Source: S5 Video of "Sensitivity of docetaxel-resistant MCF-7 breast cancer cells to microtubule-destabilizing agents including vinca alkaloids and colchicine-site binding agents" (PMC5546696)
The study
The authors compare human MCF-7 breast cancer cells selected for docetaxel resistance (MCF-7TXT) with control MCF-7 cells grown to the same passage number without drug (MCF-7CC), testing how each line responds to several microtubule-targeting drugs.

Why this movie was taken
It is one of six live recordings (three drugs, two cell lines) made to follow drug effects over time. It shows MCF-7CC cells in 10 µM colchicine (caption and text; a figure legend says 2 µM). Green is GFP-tagged α-tubulin, expressed transiently for 24 h before imaging, so not every cell is green. Blue is probably the live DNA dye Hoechst 33342, but the methods mention it only for a related assay. Single panel, deconvolved fluorescence, 37°C. Images were taken every 3 min for up to 2 h, starting about 5 min after drug addition; how file frames map to these times is unsure. No clock or scale bar is visible in the first and last frames.

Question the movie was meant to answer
Does the GFP-tubulin pattern in MCF-7CC cells change during colchicine treatment, and if so, how and when?

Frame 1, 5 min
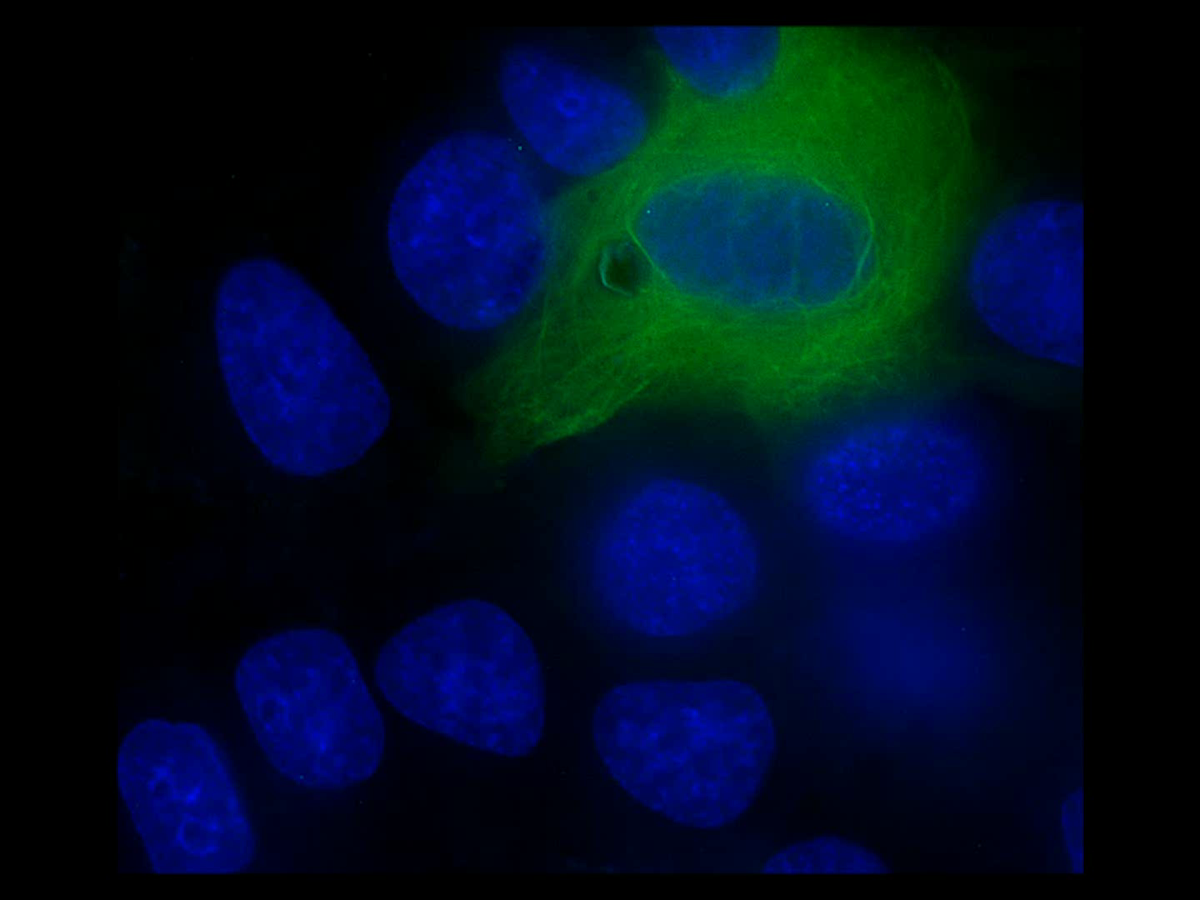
These MCF-7CC cells are docetaxel-sensitive breast cancer cells in interphase. Their microtubules are hollow polymers of α/β-tubulin dimers that exchange with a soluble pool, mostly by growing and shrinking at their plus ends. The network organises transport and helps position organelles and the nucleus. From other work, colchicine binds slowly and almost irreversibly at the α/β interface of the dimer, holding it in a curved shape that fits poorly into the lattice. Dynamic microtubules should therefore be lost as they turn over, while stabilised ones last longer. The experiment tests whether, and how fast, polymer gives way to free tubulin.

About 5 minutes into treatment, the one clearly GFP-tubulin-expressing cell still has an extensive network. Fine filaments run through its cytoplasm, fan into the tapered extension, curve around the nucleus and apparently cross over it. The haze between them is probably free dimer, perhaps raised by overexpression, plus out-of-focus microtubules; with no pre-drug frame, I can't tell whether some disassembly has begun. A rounded compartment beside the nucleus, probably a vacuole, excludes tubulin. The neighbours, seen only by their DNA, have smooth-edged nuclei without condensed chromosomes, so no mitosis is evident, and their microtubules can't be assessed.

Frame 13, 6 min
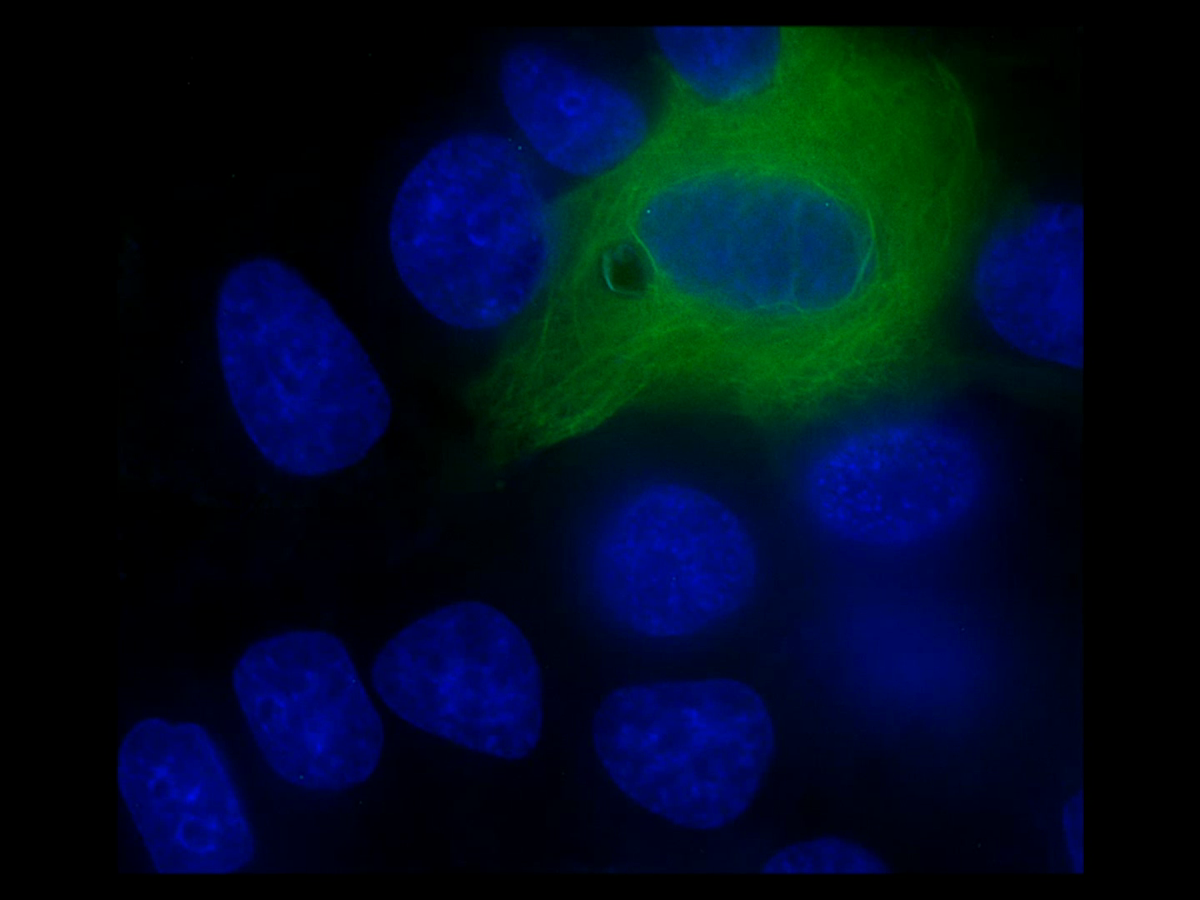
The GFP-tubulin cell keeps its microtubule network over this short interval, with no clear shift from polymer to free tubulin. Filaments still fan into the tapered extension, and the bundle at one end of the nucleus and the strand crossing it both persist. The haze between them hasn't obviously risen. Where that strand meets the nuclear margin, the filaments have rearranged into a small arch. Motor or actomyosin forces probably bent or slid them, though a small change in focus could contribute.

This persistence fits colchicine's slow binding, but doesn't show that the drug is inactive. Some plus ends could already have stopped growing, and lone microtubules could be disappearing unseen in so dense an array. Stable microtubules may also account for the strands that stay put. The elapsed time is uncertain too, given the reported 3-minute sampling.

The tubulin-free compartment looks slightly rounder, and the neighbours' nuclei remain in interphase.

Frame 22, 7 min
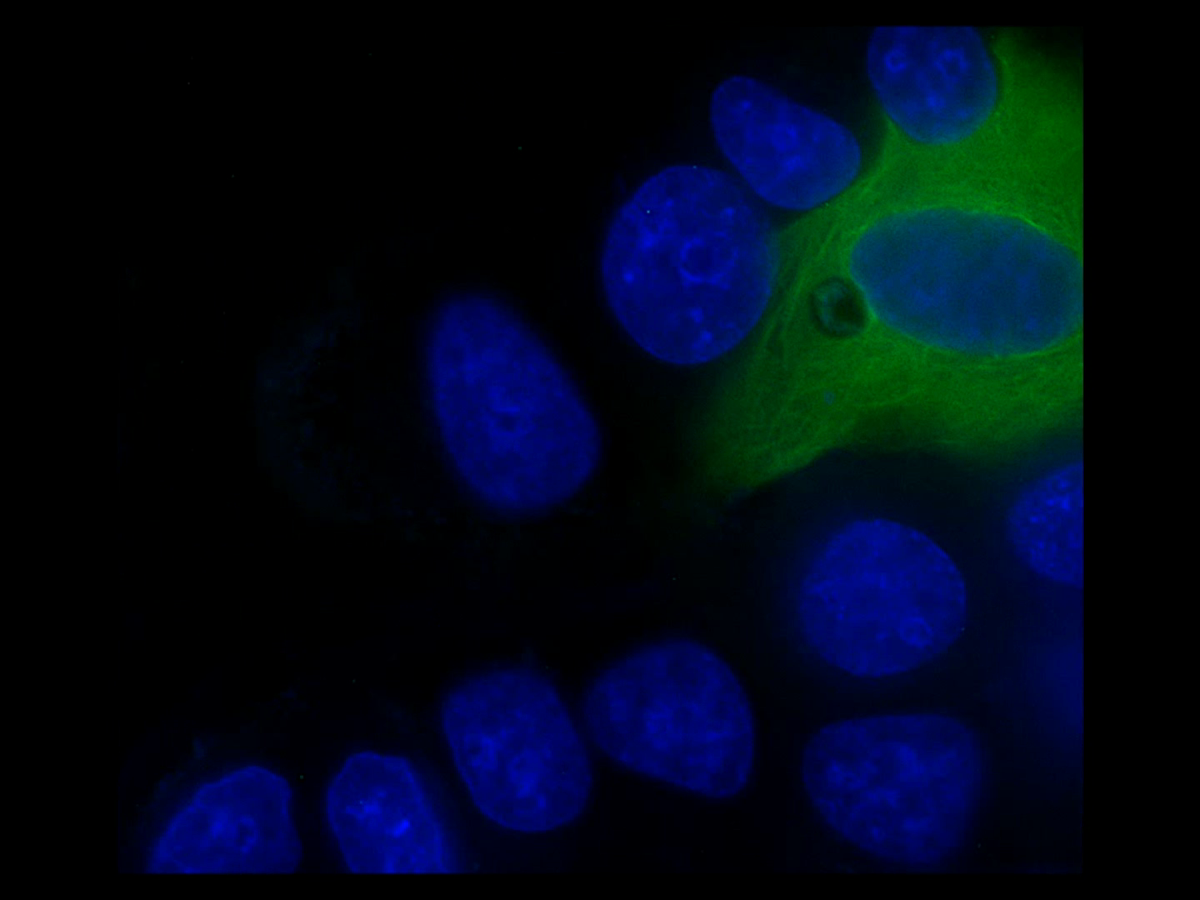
The GFP-tubulin cell still holds much of its tubulin in polymer: fine filaments cross the cytoplasm, skirt the nucleus and fan into the tapered extension. All the cells shifted together without changing their spacing, so the field moved and the cells did not migrate.

The strand over the nucleus and the bright filament along the nuclear margin beside the vacuole are no longer visible, and the filaments elsewhere stand out less from the haze. Colchicine-driven loss of polymer could do this, but the focal plane probably changed too, because neighbouring nuclei now show different nucleolar rings and chromatin foci while one has blurred. I therefore can't count this as depolymerisation, and focus now looks a likelier cause of the arch at 6 minutes than I suggested. The bundle at the nucleus's far end has reached the edge of view and can't be judged.

The nuclei, including those newly in view, still look interphase, with smooth outlines and, in several, visible nucleoli.

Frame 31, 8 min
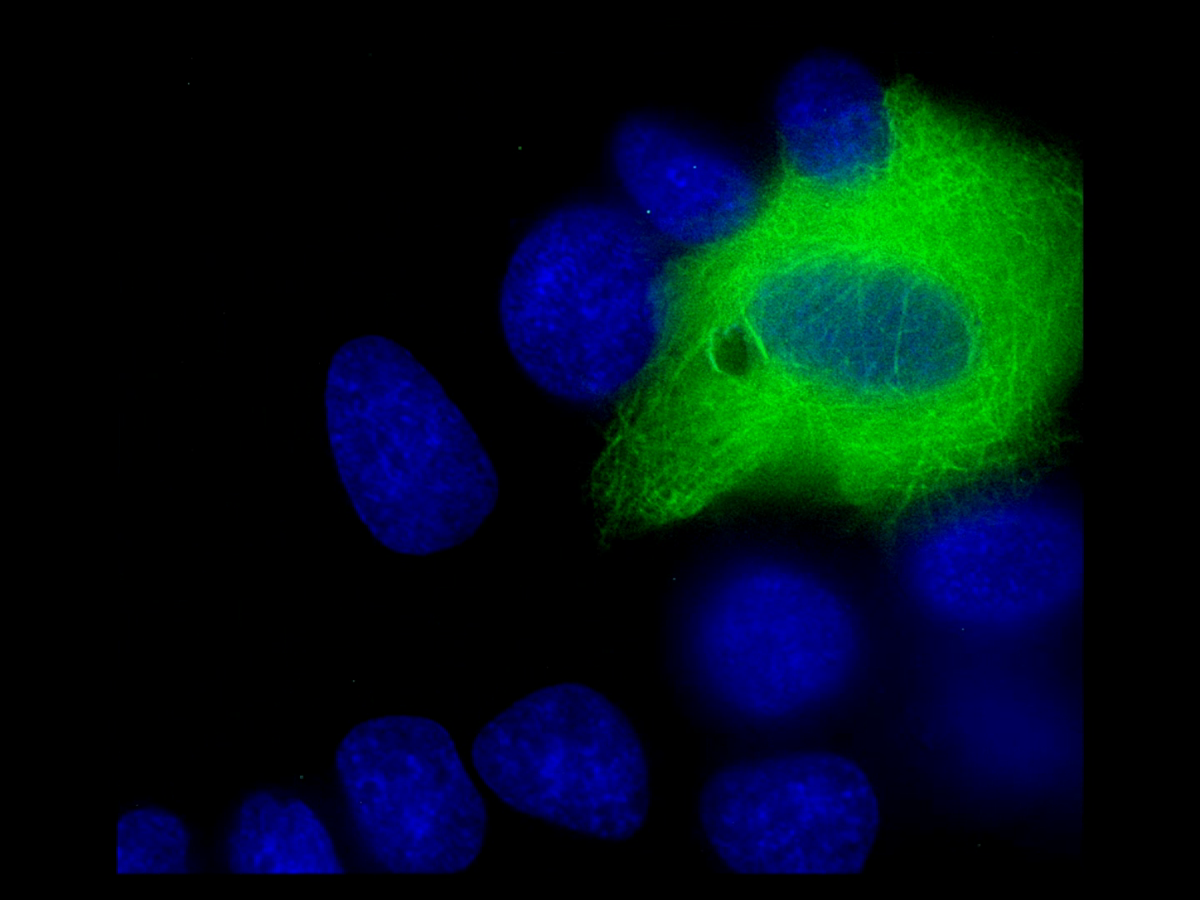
The GFP-tubulin cell still keeps an extensive microtubule network. The strand across its nucleus and the filaments between nucleus and vacuole are visible again, so their absence at 7 minutes was most likely a focus effect and not drug-driven loss. Regrowth into the same places within a minute, with colchicine present, is far less likely. Nucleolar rings have faded from neighbouring nuclei, showing that the focal plane changed again. It probably now grazes the nuclear surface, perhaps the underside, since the thin cell edges are sharp too.

In this plane, several microtubules cross the nucleus, others curve around the vacuole, and fine, often curved filaments criss-cross at the tip of the tapered extension. Polymer therefore still reaches the periphery, though halted plus-end growth or partial loss can't be excluded. The much brighter GFP signal is too sudden for new tubulin synthesis and more likely reflects focus or display scaling, so free dimer can't be compared between frames. Visible nuclei still look interphase.

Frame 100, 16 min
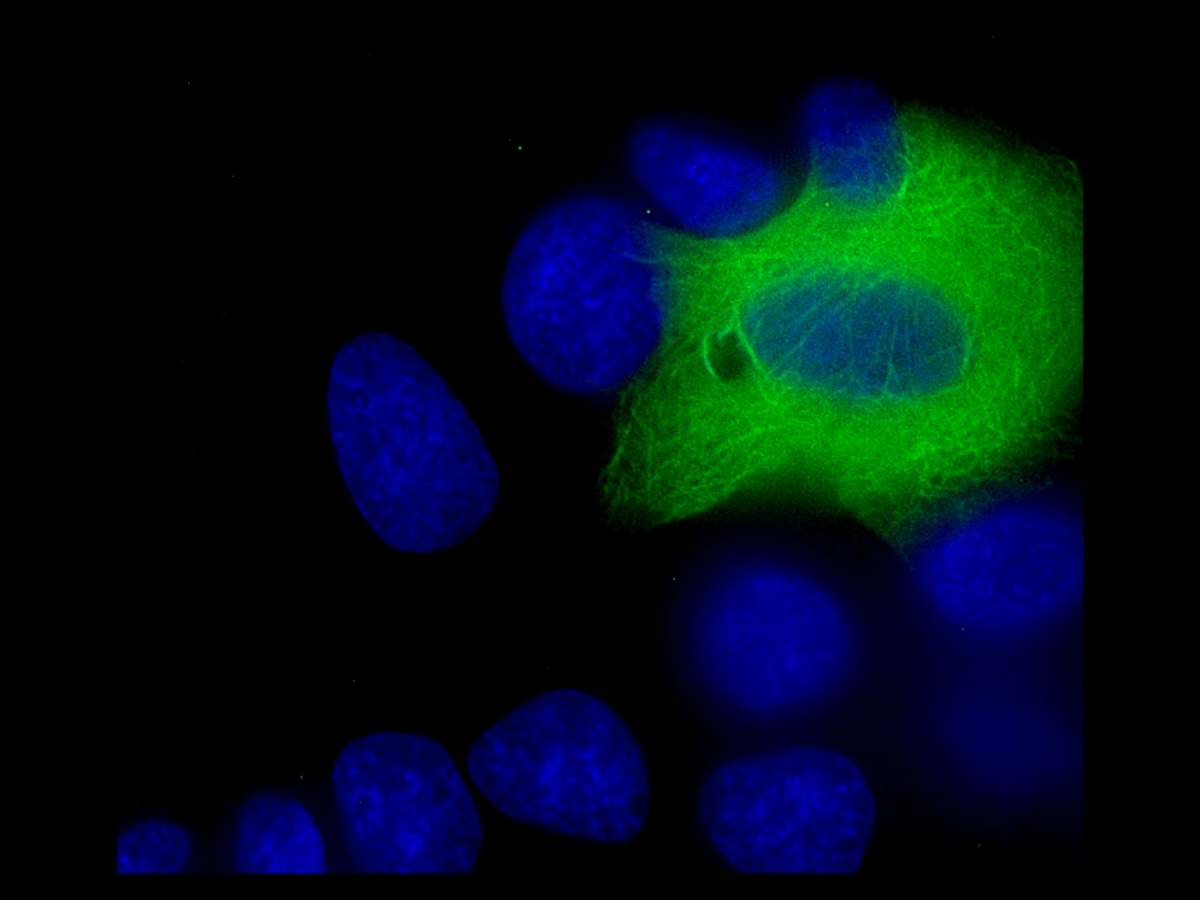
The GFP-tubulin cell is reshaping its margins while keeping a substantial microtubule array. The tip of its tapered extension retracts gradually, and the edge beside the uppermost neighbour moves inward with that neighbour's nucleus, although the cell's overall visible area hardly changes. The isolated nucleus hardly moves, so this isn't simply field drift. In other cells, microtubule loss releases GEF-H1, which activates RhoA and actomyosin contraction (PMC7399486). Early colchicine action could be doing this here, but ordinary edge movement or pulling by neighbours could too.

Polymer may be starting to thin in the extension, where filaments look sparser and more curved. Elsewhere it holds: across the cytoplasm as a whole, filaments stand out from their surroundings as well as they did at 8 minutes, and the strand over the nucleus and the bundles around the vacuole persist. That pattern would fit longer-lived microtubules outlasting dynamic ones, although their stability isn't measured. GFP signal also falls gradually, over the nucleus as well, which is probably bleaching; depolymerisation alone would redistribute tubulin, not remove it. Partial loss is therefore only suggested, and only locally. The visible nuclei remain in interphase.

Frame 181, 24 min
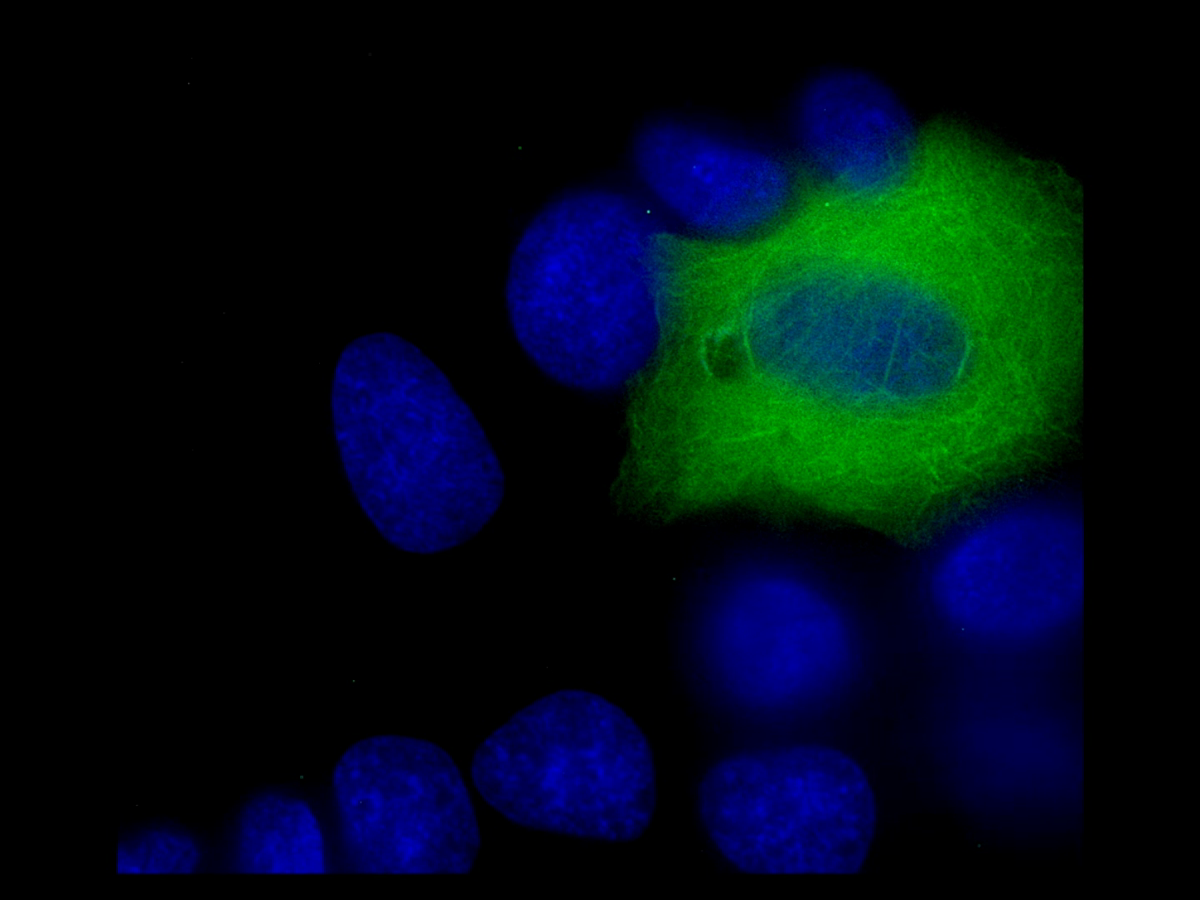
The GFP-tubulin cell now appears to be losing some of its microtubules. Many of the strands fanning across its nucleus at 16 minutes fade between about 18 and 23 minutes, until one straight strand stands out with several faint ones. The filaments around the vacuole and in the extension also thin, leaving more diffuse cytoplasmic tubulin, and filament contrast averaged over the cytoplasm falls over several frames. Neighbouring nuclei keep equally sharp chromatin, so a shift of the focal plane is unlikely to explain it, though thickening of this cell could add haze. This strengthens the suggestion of partial depolymerisation made at 16 minutes. Turnover probably removes dynamic microtubules that colchicine-bound dimers cannot replace, while survivors such as the straight strand and the bundle at the nucleus's far end may be stabilised or bundled.

The cell's corners draw in, and it withdraws from over the uppermost neighbour's nucleus. The concave edge between the extension and the opposite corner fills outward, so the outline is smoothing rather than shrinking, with its visible area nearly unchanged. This fits reduced microtubule support or increased cortical tension, though neither is measured. Visible nuclei remain in interphase.

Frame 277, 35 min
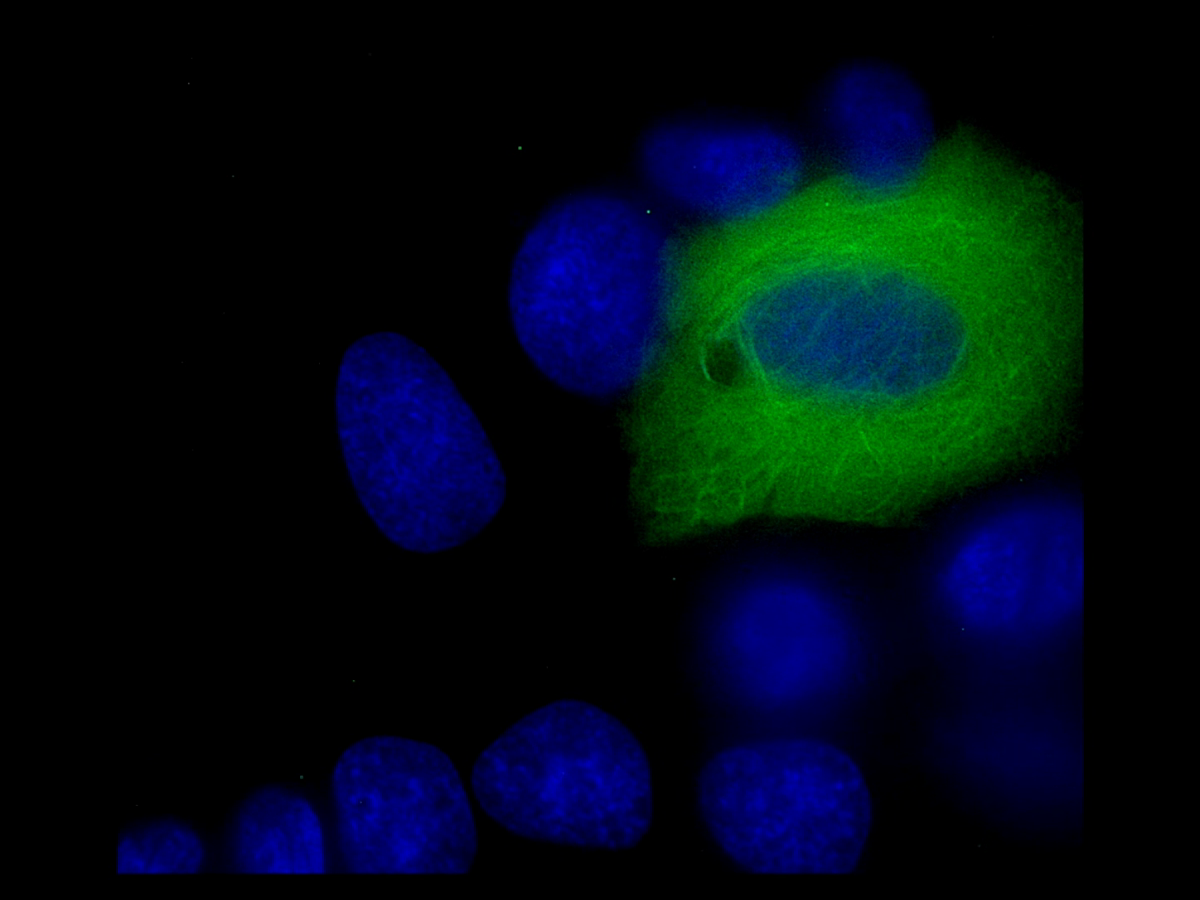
The GFP-tubulin cell still keeps substantial polymer, but its visible array now curves more around the nucleus. The bright straight strand crossing the nucleus dims from about 28 minutes and is lost among several faint oblique strands by 35. Meanwhile filaments gather between nucleus and vacuole and run in arcs along the upper nuclear margin. Retracting edges and cortical tension may be sweeping surviving microtubules inward, although a small change in this cell's height could also reveal these arcs. The return of multiple strands over the nucleus means their fading by 24 minutes wasn't a lasting loss there; they may have slid or tilted out of the focal plane. Filament contrast across the cytoplasm doesn't recover, however: it eases a little further to about 28 minutes and then levels off, while neighbouring chromatin stays sharp. Partial thinning therefore remains the likelier reading in the cytoplasm.

The margins change more convincingly. The corner beside the large round neighbouring nucleus withdraws, and the lower corner opposite the extension pulls in mainly between 26 and 29 minutes, straightening the edge. The extension's tip shifts downward while remaining filament-filled, so the cell is reshaping, not uniformly collapsing. Colchicine-driven contractility is plausible but untested. Visible nuclei remain in interphase.

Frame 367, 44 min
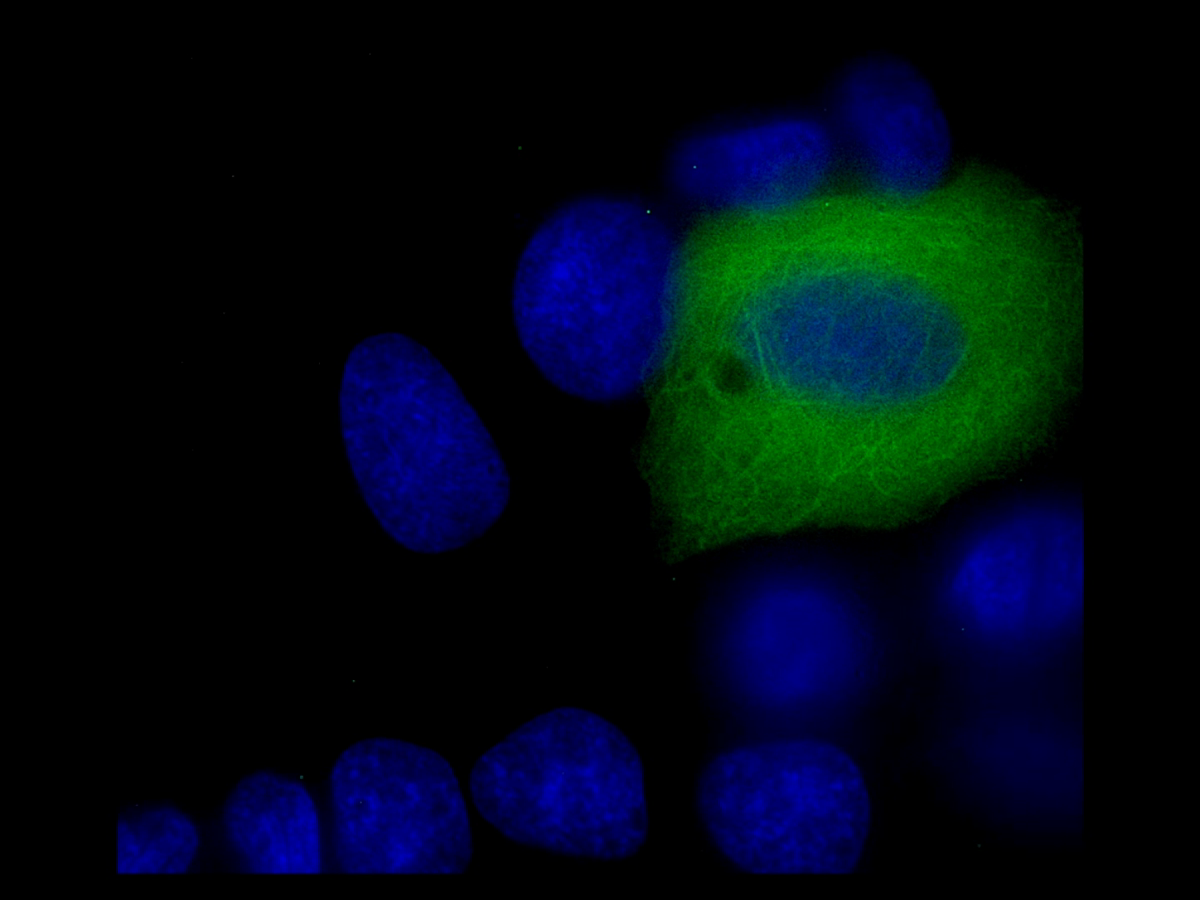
The GFP-tubulin cell keeps contracting on the side facing its neighbours while retaining many microtubules. Its upper corner and the edge by the vacuole draw in steadily, and the extension's tip swings under the cell body. The lower edge opposite moves slightly outward and loses its notch, so this is again reshaping, not uniform shrinkage. The two uppermost neighbours' nuclei slide along the retreating margin, much farther than the isolated nucleus. Adhesion between cells might be coupling them, or the neighbours may be moving independently.

Between nucleus and vacuole, the arc of filaments resolves into a few straight, parallel strands by about 41 minutes, probably a persistent, perhaps stabilised bundle. In the extension, filaments look short, wavy and tangled, as expected if shortening edges buckle surviving microtubules. The perinuclear arcs and the filament bordering the vacuole fade, but the nuclear outline blurs too, so focus may explain that. Substantial depolymerisation therefore still isn't shown. Visible nuclei remain in interphase.

